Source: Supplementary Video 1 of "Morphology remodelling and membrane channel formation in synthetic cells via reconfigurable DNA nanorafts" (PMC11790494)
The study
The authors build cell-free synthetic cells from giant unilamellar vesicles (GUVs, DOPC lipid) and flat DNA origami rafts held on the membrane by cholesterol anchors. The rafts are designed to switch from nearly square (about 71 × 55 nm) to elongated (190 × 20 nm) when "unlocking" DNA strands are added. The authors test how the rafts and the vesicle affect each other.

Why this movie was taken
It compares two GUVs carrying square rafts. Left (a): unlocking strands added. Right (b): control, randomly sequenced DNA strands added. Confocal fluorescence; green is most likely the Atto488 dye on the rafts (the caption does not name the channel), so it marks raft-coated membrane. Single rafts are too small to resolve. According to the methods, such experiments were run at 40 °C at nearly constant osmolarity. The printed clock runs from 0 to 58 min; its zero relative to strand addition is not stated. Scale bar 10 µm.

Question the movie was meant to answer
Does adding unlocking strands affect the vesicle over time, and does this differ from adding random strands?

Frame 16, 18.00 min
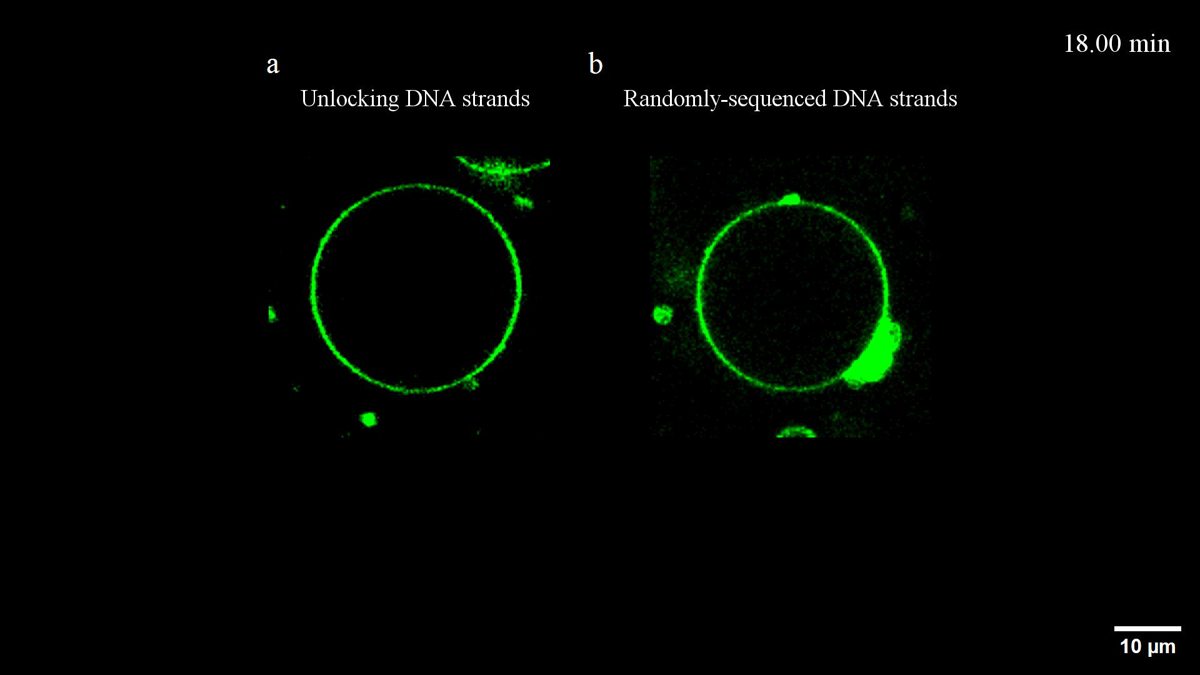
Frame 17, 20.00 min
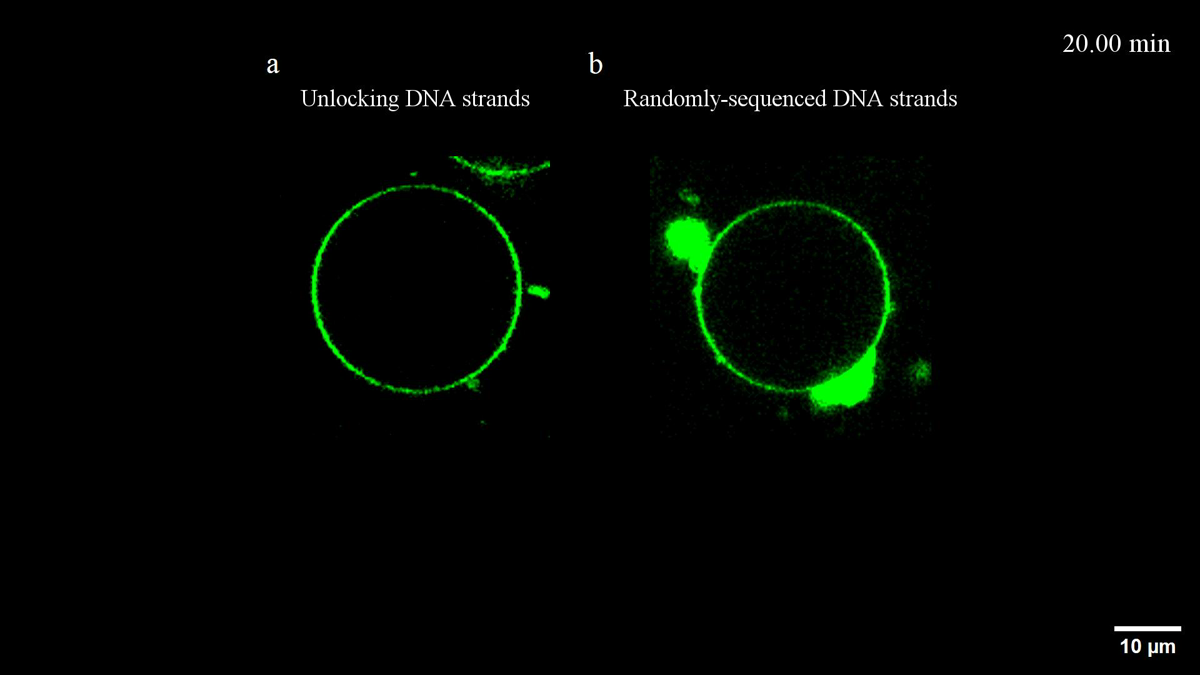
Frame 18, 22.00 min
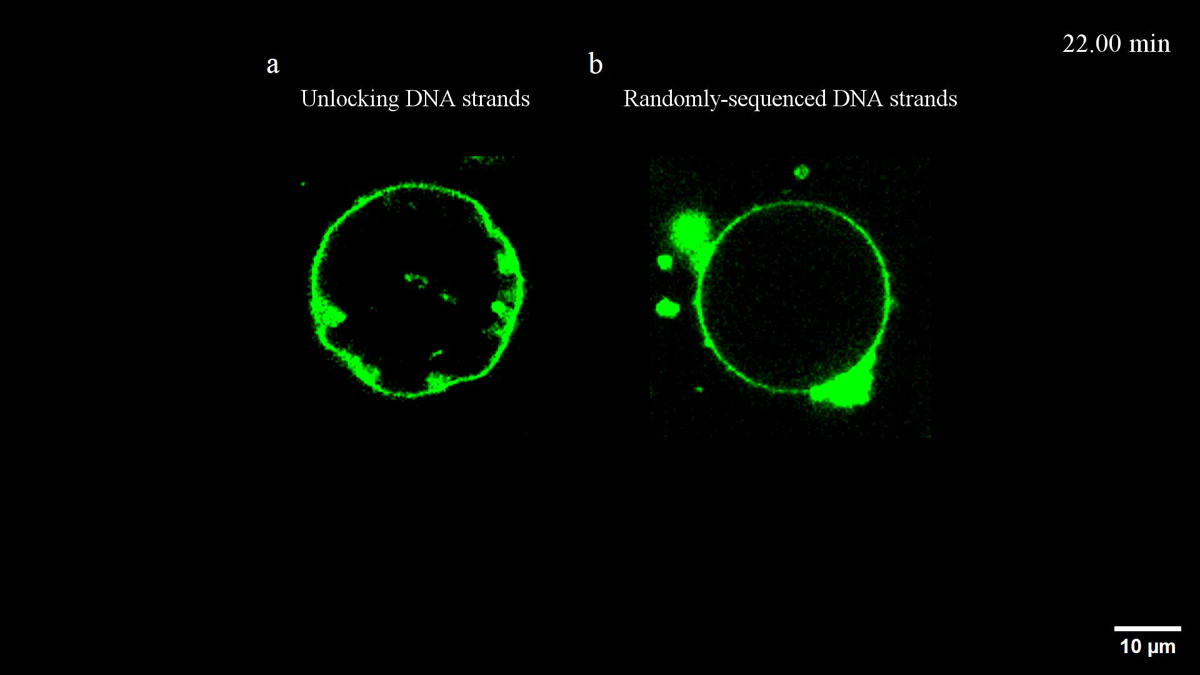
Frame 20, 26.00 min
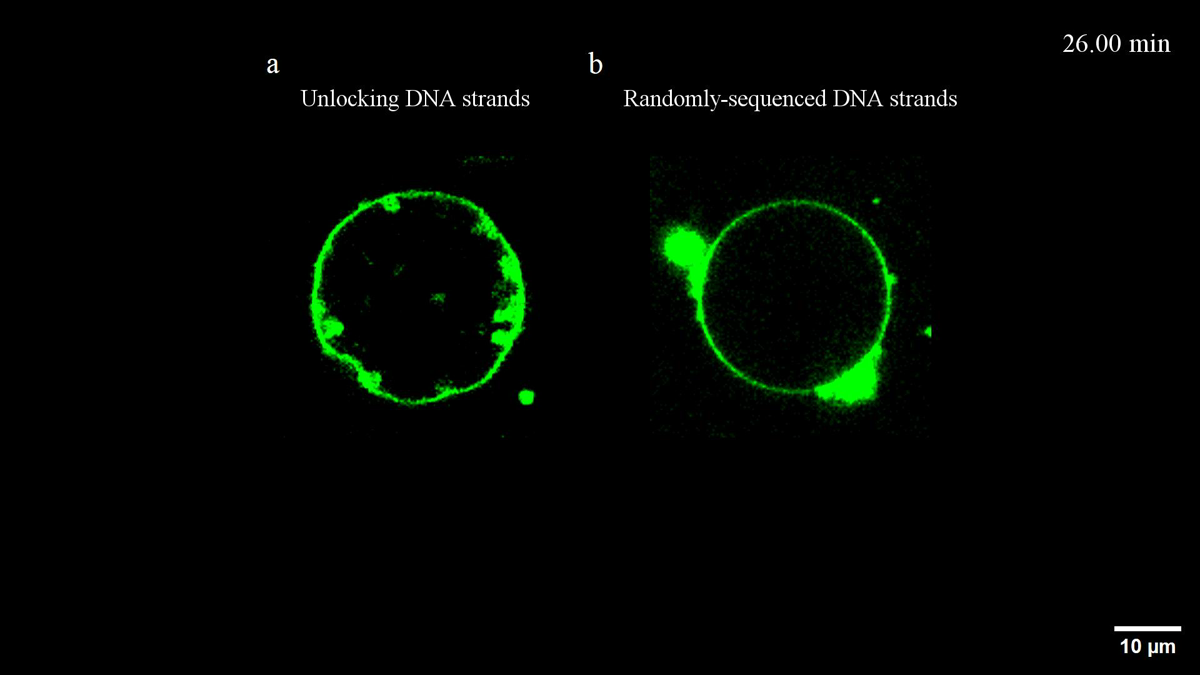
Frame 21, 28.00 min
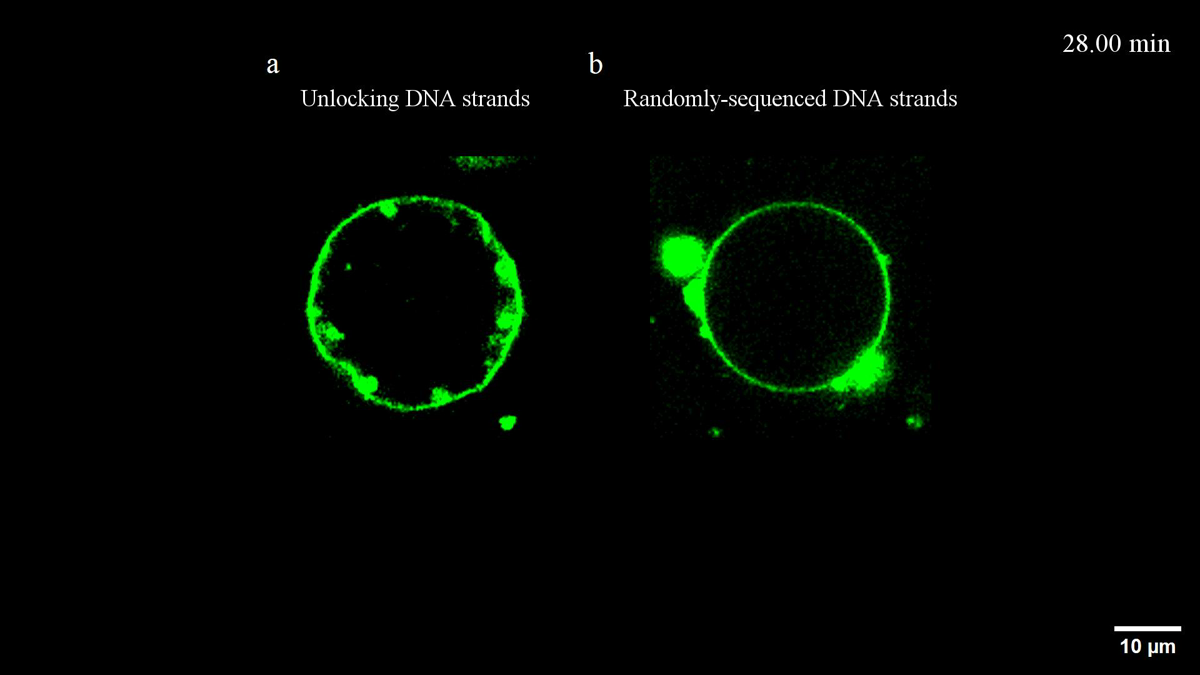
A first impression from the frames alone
A raft-coated vesicle folds inward between two views after 20 quiet minutes, while the random-strand control stays round. Seen: at 20 min the contour is smooth and circular. At 22 min several flanks are flattened or dented, raft-bright masses project inward and fragments lie in the lumen, yet the width stays near 31 µm. The control at 22 min is round. Inference: elongated rafts crowd and align until bending stress exceeds membrane tension, so the coat buckles at a threshold rather than bending gradually. All folds go inward, as expected if a crowded outer coat imposes negative curvature or buckles under compression. Unchanged width with extra folded membrane implies a hidden area reservoir or lost volume out of plane. Late strand arrival, osmotic shock or a gap in the record could look the same. One vesicle per condition.

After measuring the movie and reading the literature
Sudden vesicle folding rests on a broken timeline
One vesicle coated with shape-switching DNA rafts does look folded after the switch signal, as the authors report, but this movie cannot show that it collapsed suddenly, because it is made of separate static blocks and reuses frames in both panels, including seven exact repeats in the control.

Does a membrane coated with switching DNA rafts give way suddenly, as a threshold instability would predict? The tests needed (raw acquisition times, focus position, a lipid channel, raft switching in the same vesicle, a second vesicle filmed through onset) are not available, so neither cause nor speed is established.

What is seen, in 1 of 1 vesicle: round at the 20 min label; at 22 min raft-bright lumps project inward all around and fragments sit in the lumen. Inner-band signal goes from 0 to 13% and intensity-weighted contour spread from 0.014 to 0.041, while diameter changes by 1.7%. The outer outline stays almost circular: under 5% of angles are dented by more than 0.6 µm, whereas the same measure finds dents over 3 µm in Video 3a. 'Lumps inside a nearly round shell' fits better than 'the whole contour folds'. The control looks round, but outside debris inflates its numbers.

The timing is the weak point. Seven of seven control frames labelled 46-58 min are exact copies of those labelled 2-14 min. Three unlocking frames, 34-38 min, repeat 28-32 min with one constant shift, down to noise and fragments. Video 3 shows no repeats in the same search. The unlocking panel has three hard joins between largely static blocks. At the first, 8-10 min, the vesicle stays round but its diameter jumps 5-6%, its rim dims and a neighbour appears, so at least that join is a change of plane, settings or material. Against this reading for the 20-22 min join itself: no repeated frame touches it, and diameter and neighbour position agree across it. The control's independent record ends at 44 min, although Fig. S15 supports it separately. The reason for the repeats is unknown.

The deformation itself survives. The paper reports it from about 30 min, with 43% of vesicles deformed then and 72% at 60 min, against 11% before, and already proposes a critical raft pressure that destabilises the sphere. An inward-only rule is not general, and without a lipid channel the inward masses cannot be identified.

Judgement: real, already reported deformation, about 90%; the apparent suddenness due to a break in the record, about 60%; a true two-minute collapse, about 20%. Nearest opened work beyond the source is curved-origami sculpting, PMC5824810. Only the suddenness would be new, and no kinetics should be taken from this video.

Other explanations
1. True threshold collapse within about 2 min (first reader). For: abrupt change, near-equal diameter, same field, and the paper's qualitative critical-pressure model. Against: untrustworthy clock, one vesicle, near-round outer edge, no switch readout. About 20%.
2. Focus change alone reveals pre-existing lumps. For: rim signal rises and neighbour arc dims together. Against: 0% inner signal before, lumps all round afterwards, population data. No z-stack to test it. About 10% as sole cause.
3. Different vesicle after the join. For: the 8-10 and 46-48 min jumps. Against at 20-22 min: diameter and neighbour position. About 10%.
4. Local osmotic or mixing shock. For: hyperosmotic baths enhance deformation in the paper. Against: random strands leave vesicles round. Untested here. About 5%.
5. Inward direction as a mark of coat compression. Not supported as a rule: Fig. 2a and Figs S23-S24 show both inward and outward departures. The bright masses could be folded membrane, raft aggregates or internalised vesicles; no lipid channel.
6. Hidden area reservoir or lost volume: untestable from one saturated plane.
These overlap, so they need not sum to one.

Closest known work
Nearest: PMC11790494 (source, opened): same deformation and same threshold idea; population time points rather than a sudden onset in one vesicle. Left as new if true: only the suddenness, which this movie cannot establish. PMC5824810 (passages opened): membrane-bound curved DNA origami deform vesicles depending on curvature, affinity and density, including shallow evagination/invagination with convex shapes; differs in needing curvature and usually a hyperosmotic trigger, with flat or linear origami doing little. PMC12095062 (passages opened): RNA origami made inside vesicles deforms about 5% of producing vesicles; differs in inner-side, expressed RNA. Abstracts only: PMC12511405 (DNA shells, gradual directed budding), PMC4709067 (ordered encapsulated particles flatten vesicle faces). Stachowiak protein crowding, cited in Fig. S17, not opened.

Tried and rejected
Two contour measures were discarded for SDk: debris bridged into masks and poor seeding gave failed fits even on plainly round vesicles. A circle-seeded fit replaced them, with Video 3a as positive control. Outer-edge SDk proved blind to inward lumps, so an intensity-weighted contour was added. Control SDk is inflated by outside debris and is not used to prove roundness. The 48-58 min shape was excluded from circle fits. 'Different vesicles at 20 and 22 min' was not favoured. Membrane-area claims were dropped because the display is saturated and only one plane is shown. On rechecking, the probability of a record break as cause of the step was lowered from 75% to 60%, because no repeated frame touches that join and diameter and neighbour position agree across it.

